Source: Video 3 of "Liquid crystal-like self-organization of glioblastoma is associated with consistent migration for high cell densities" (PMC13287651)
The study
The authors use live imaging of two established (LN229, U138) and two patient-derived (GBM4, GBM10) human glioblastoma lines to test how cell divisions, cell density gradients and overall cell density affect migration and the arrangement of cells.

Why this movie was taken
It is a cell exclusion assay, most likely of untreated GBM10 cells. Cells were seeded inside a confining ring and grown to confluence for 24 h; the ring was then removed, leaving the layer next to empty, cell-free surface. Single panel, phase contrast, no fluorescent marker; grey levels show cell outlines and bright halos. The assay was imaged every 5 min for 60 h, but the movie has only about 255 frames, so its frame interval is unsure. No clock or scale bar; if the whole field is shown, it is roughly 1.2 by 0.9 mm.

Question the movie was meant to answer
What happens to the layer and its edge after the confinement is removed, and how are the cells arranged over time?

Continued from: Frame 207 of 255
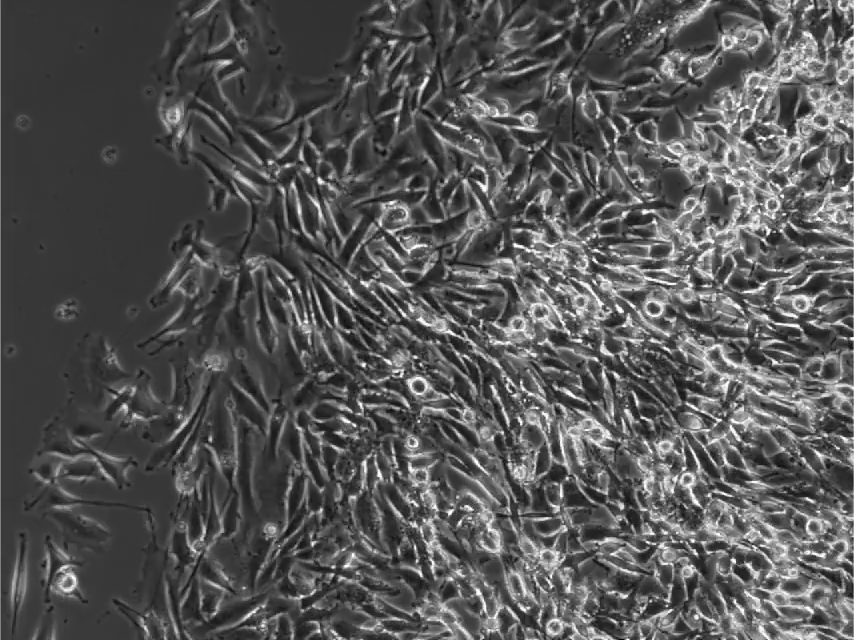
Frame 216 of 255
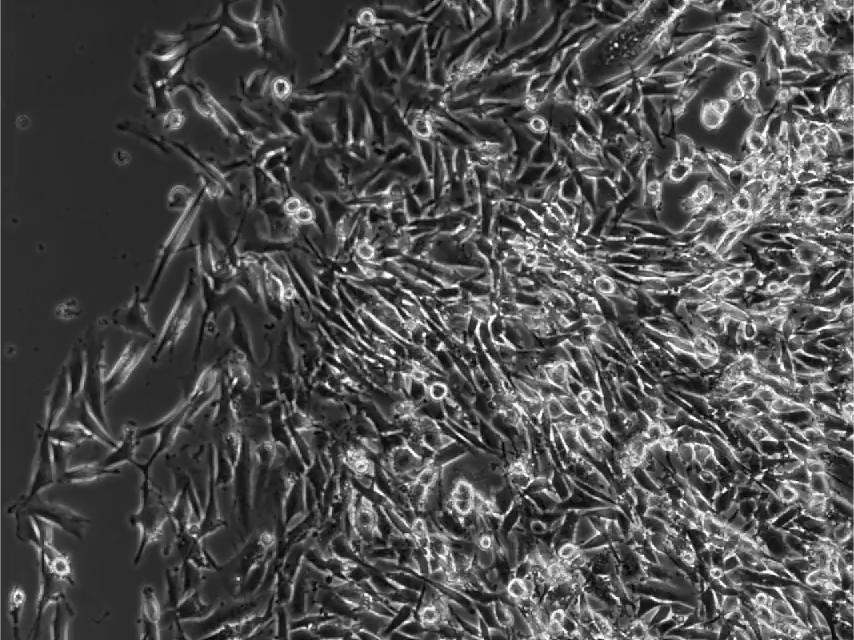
The front reconnects along its outer rim while staying porous behind it. Leaders stretch into long spindles nearly parallel to the margin and meet end to end, linking the promontory with the outer network. Branched cells tie that network back to the lobe, though large bare spaces remain. At the promontory, tip cells spread outward around a newly opened gap, held by slender links, so traction again outpaces filling.

Division continues just behind the front: two cells round up in turn and each becomes a doublet, good evidence of mitosis. The leader I called probably mitotic stays round and undivided throughout, which weakens that reading; a neighbouring spindle now rounds too.

Inside, the large opening's closure fails. It expands until it nearly joins the one by the granular cell, then spindle and rounded cells separate them again. Tight clumps sit within both, probably cells that lost grip and now adhere mainly to each other. Deeper in the lobe, a similar patch appears around rounded cells, either a new tear or a very flat cell. Neighbouring streams stay aligned.

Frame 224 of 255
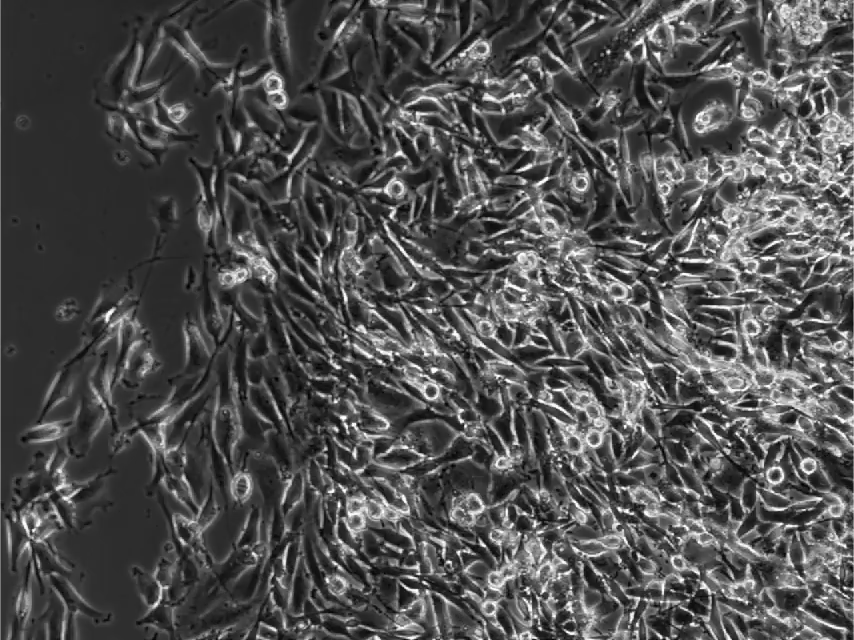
The front loses its continuous outer rim while the interior tear closes further. The long spindles joining the promontory to the outer network shorten and part early on, leaving one small cell tethered to the network by a thin strand; traction probably outlasted end-to-end contacts. The network keeps slender links to the lobe, so this is loosening rather than full escape. In the leader group farther down, the recently rounded spindle re-spreads without visibly dividing, so it was probably a temporary loss of grip. The older round leader stays a tight ball until frame 223 and then abruptly breaks into several irregular bright lobes. Together with its long delay, that suggests an abnormal division or blebbing rather than ordinary mitosis.

Behind the edge, a persistently round promontory cell finally becomes a doublet, and another lower down rounds, elongates and splits: good evidence of mitosis. A third shows a dark central band, possibly aligned chromosomes.

Spindle cells enter the large opening and quickly close it, then narrow the one beside the granular cell around its tight clump. The granular cell narrows again as neighbours take over its flank. Deeper, several rounded cells gather, dividing or poorly attached; the streams persist.

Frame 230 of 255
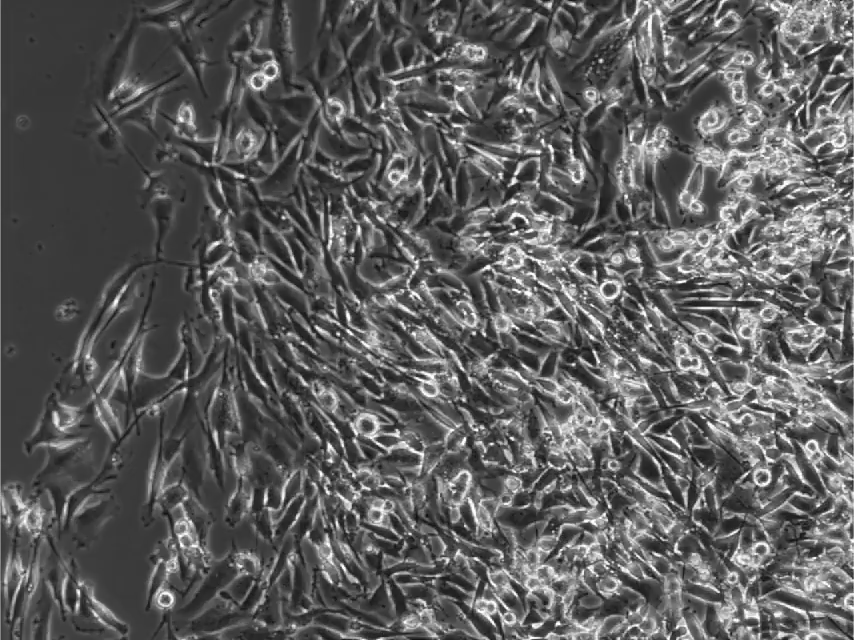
The layer tears again at its weak interior site while the outer rim reconnects, so the closure I described did not last. The band of rounded cells below the tight clump thins and parts, and two spaces become one larger opening within a few frames. A rounded pair or small cluster stays tethered across it by fine strands, probably retraction fibres or stretched adhesions. Rounded cells crowd the rim; recurrence here suggests that poor grip makes this region fail under pull from its neighbours.

At the front, the small tethered cell elongates and sends thin links to both promontory and lobe, while the outer network's leaders lengthen along the margin, again bridging it.

The cell with the dark central band becomes a doublet and then spreads, strongly supporting aligned chromosomes and mitosis. Near the lower lobe edge another cell rounds and becomes a pair. The promontory doublet stays round, so its re-spreading is slow. Spindle cells fill loose lobe patches, making the diagonal stream more continuous.

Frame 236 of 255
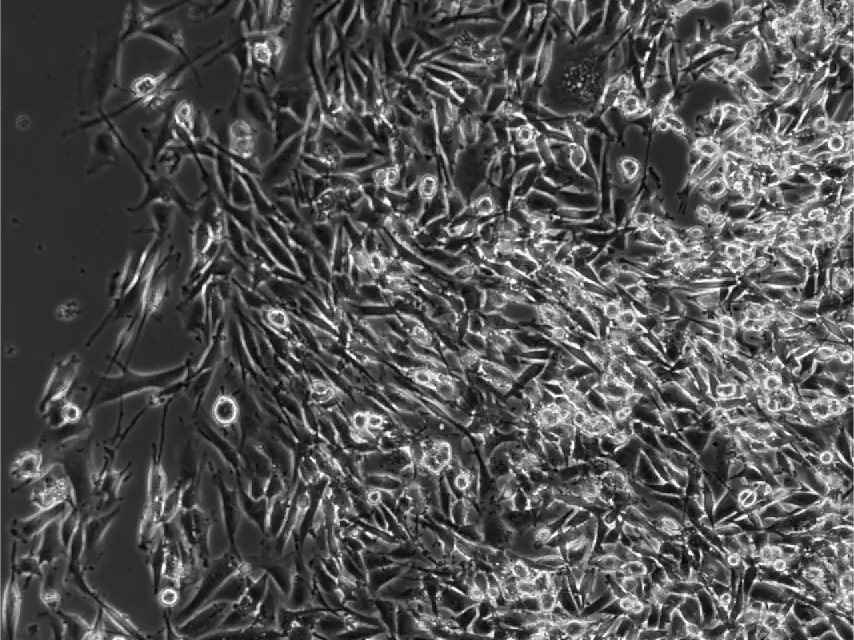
The layer's weak interior site fails further, now toward the front. The rounded pair tethered across the opening shortens onto the deeper rim. The upright spindle cells on the opposite side then lose their spread shape, leaving a tight ball in bare space crossed by only a thin strand. Lost adhesion followed by recoil is the likeliest cause, though that ball could be entering mitosis. The granular cell re-spreads from a narrow wedge to a broad body, so its contraction is unlikely to be driving this tear.

At the front, the outer network's long spindles shorten, and the small tethered cell loses its straight link to them but branches toward the promontory. A broad, concave-edged cell still ties the network to the lobe.

Division continues: a round lobe cell becomes a doublet, as probably does one outer leader, showing that even loosely connected cells can divide. Another lobe cell and a promontory leader round up without yet splitting. The diagonal stream persists.

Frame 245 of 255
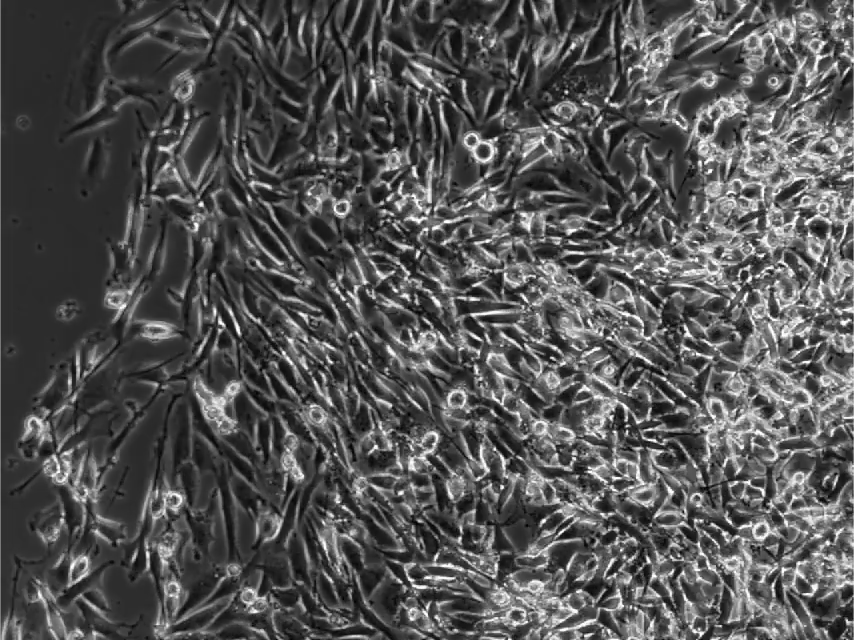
The layer mends its weak interior site while its outer rim relinks. Spindle cells push into the main opening until only a narrow gap is left, and the tight ball gives way to spread cells there. It probably regained adhesion, although I cannot exclude a division. Beside the granular cell, bare space persists with a few small round cells stranded in it, so the repair is partial. That cell narrows again as spindle neighbours cover its flank.

At the front, long spindles join end to end from the promontory to the outer network, but the concave-edged cell thins to slender branches, leaving the network weakly tied to the lobe. The rounded promontory leader re-spreads into branched, elongated forms; the small cell below it is now separate.

A round cell inside the layer becomes a doublet, good evidence of mitosis. The large round lobe cell divides abnormally: after seven or eight frames as a ball, about twice as long as the quick front divisions, it turns three-lobed at frame 244 and by 245 is an irregular group of about three bodies. A tripolar mitosis is the likeliest reading, though blebbing before death is not excluded; multipolar mitoses in other cancer cells also show a prolonged metaphase (PMC2289843). Upright and diagonal alignment persists.

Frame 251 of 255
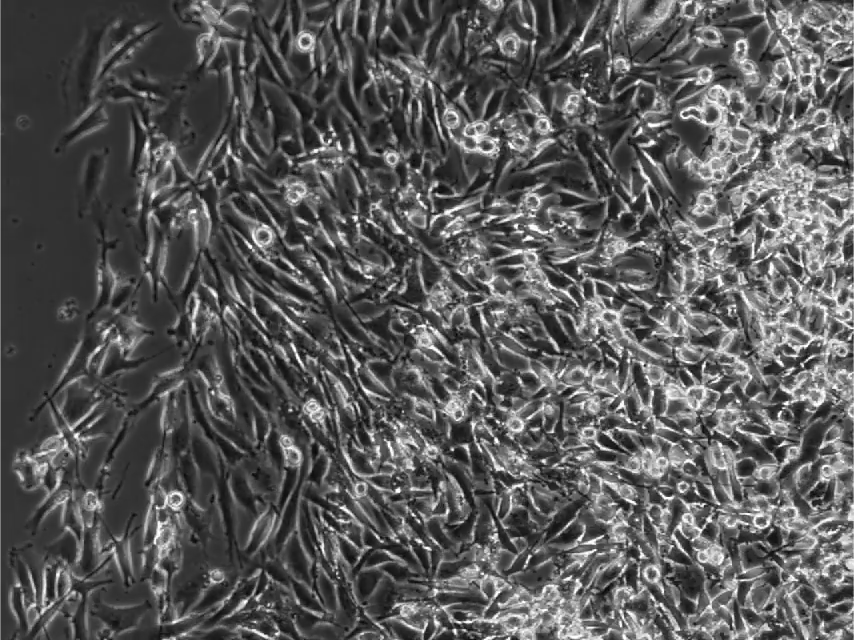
The layer stays mobile throughout, while its front loosens again. Outermost spindles joining the promontory to the outer network shorten and part midway through the interval, as an adjacent bright, elongated cell rounds and probably re-spreads into the network. Branched cells and slender links still tie this network to the lobe. At the top, the arc of leaders opens as a persistently round cell shifts toward its base, so end-to-end contacts again fail under traction.

The products of the three-lobed lobe cell dim and flatten over about six frames, which favours a completed abnormal division over death, although I cannot count the surviving daughters. Division continues: a long-round lobe cell ends as a probable doublet, and two others newly round up.

Spindle cells hold the partial interior repair, though rounded cells still crowd its rim and a gap remains. Deeper, compact, poorly aligned cells keep rearranging, and one broad, flat cell lengthens into a diagonal form, so crowding has not frozen them. Toward the front, cells remain longer and aligned, probably because traction and freed space favour polarity.

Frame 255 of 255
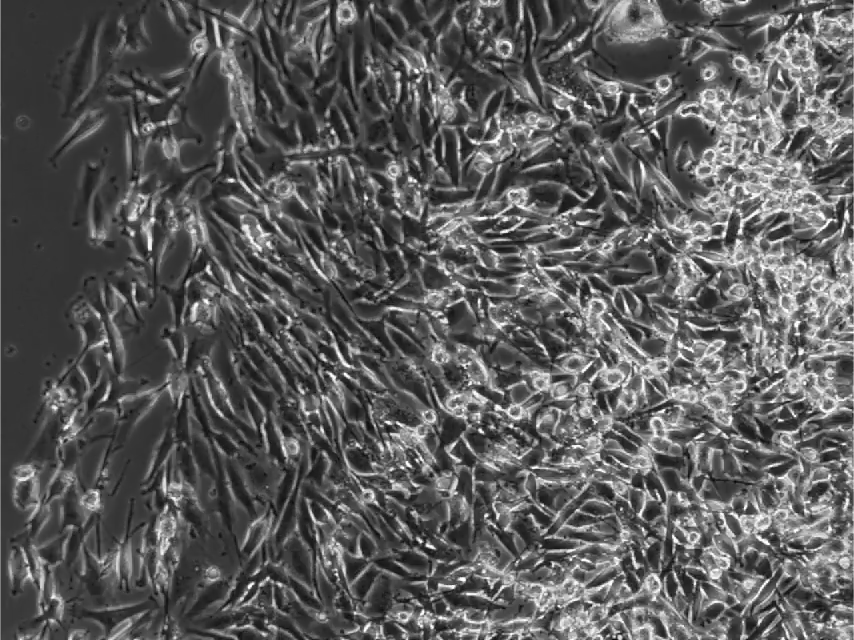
A second large cell, not the granular one, contracts at the upper margin and space widens beneath it. It has come into view beside the promontory side of the interior opening, pulls from a wedge into a compact, bright body, and the bare area below it, already partly open, grows into a wide arc-edged gap. Its contraction may help open that space, but withdrawing neighbours could do the same. The granular cell followed so far stays small and compact, hemmed in by spindle cells, and changes little. The older interior gap persists, with rounded cells still crowding its rim.

Division continues in the lobe: a persistently round cell becomes a doublet, and two others elongate or dim after rounding, probably dividing too. At the front, the isolated cell below the arc of leaders shifts toward the outer network but stays separate as the network's tip retracts.

Deeper, compact cells keep exchanging neighbours and opening small spaces without lining up, while cells toward the front remain long and aligned. The movie thus ends with a mobile, porous sheet: traction and division extend it, contacts break and re-form, and crowding changes cell shape and order without stopping movement.

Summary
Glioblastoma cells released from confinement spread as a connected but porous sheet. Leaders probably pull by actin protrusion, adhesion and myosin contraction, while neighbours hold on, follow and divide. The interval is unlabelled; clear front divisions stay round for four or five frames before splitting, which fits the usual hour or so of mitosis if the movie spans 60 h (about 14 min per frame) better than 5 min per frame.

The disturbed edge first re-flattens (frames 1–33, ~0–8 h), then advances actively (33–97, ~8–23 h). The mean front speed rises from roughly 0.5 to 1.6 µm per frame by 97–137 (about 2 to 7 µm/h on that time base). A leader first detaches by frame 115 (~27 h) but is probably recaptured by 137 (~32 h), as cells bridge the notch. From about frame 99 (~23 h) an interior site opens and partly heals repeatedly, with a marked tear by 163 (~38 h). From 183 (~43 h) leaders separate and relink, leaving a loose outer network by 207–255 (~49–60 h).

Doublets that flatten into spread cells show division at the front and inside throughout, even in a nearly detached cell (185); a few look abnormal (55–60, 244–245). The layer grows from about 0.3 to 0.9 of the field, and the front gains roughly 400–650 µm if the scale is right. Many cells behind it end compact and rounded, but still rearrange.

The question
Partly answered. After release, the layer expands into free space mainly as a connected sheet (1, 65, 137), then loosens into a porous front with mostly reversible detachments (183–255). Division accompanies spreading.

Cells begin in local domains, some parallel to the border and others pointing toward it (1). Behind the front they form diagonal streams, largely along the outward direction (137, 189, 255), whereas the outermost leaders often lie parallel to the margin (216, 245). These streams persist but do not strengthen: local alignment stays nearly constant from start to end, whereas in one sister movie of a different, strongly aligned layer it rises by nearly half. By 255 the crowded rear is compact and large-scale order there has fallen. This fits the caption's lack of self-organization, but the line remains uncertain, because these spindle cells do not resemble the polygonal confluent layer numbered as GBM10.

One unlabelled field, without tracking, density measurement or blocked division, cannot separate traction, density and proliferation as causes.

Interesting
1. Large flat cells stand out. One granular cell migrates while cycling between broad and contracted forms (115–245), another lies in the lobe (97–158), and a third contracts at the upper margin (251–255). They could be polyploid or senescent giant cells that strain their neighbours; the probable tripolar division (244–245) and possible failed division (55–60) are one way to produce such cells. The shape cycling is clear; identity and origin are guesses. DNA, centrosome and senescence staining with lineage tracking would test origin; traction microscopy or laser ablation would test force.

2. One interior region repeatedly opens and partly heals (99–255), with rounded cells along its rim. The openings recur within a small area near the granular cell's early position, although that cell moves on, so that cell alone is unlikely to be the cause. A weak patch of dish surface, poor cell adhesion, or streams that pull apart there could each explain it. Recurrence is clear, the cause is not. Reseeding the same dish area would test the surface; adhesion, myosin and death reporters with stress maps and mild myosin inhibition could separate the rest.

3. Leaders break away, shorten and relink (115–137, 183–216). Partly reversible contacts could let cells explore without dispersing. Separation and relinking are fairly clear, though some identities were lost; the adhesion mechanism is unknown. In paediatric glioma, N-cadherin contacts can promote or restrain migration depending on the surroundings (PMC10937189). Sparse nuclear labelling, N-cadherin imaging and its knockdown would show whether recapture depends on that adhesion.

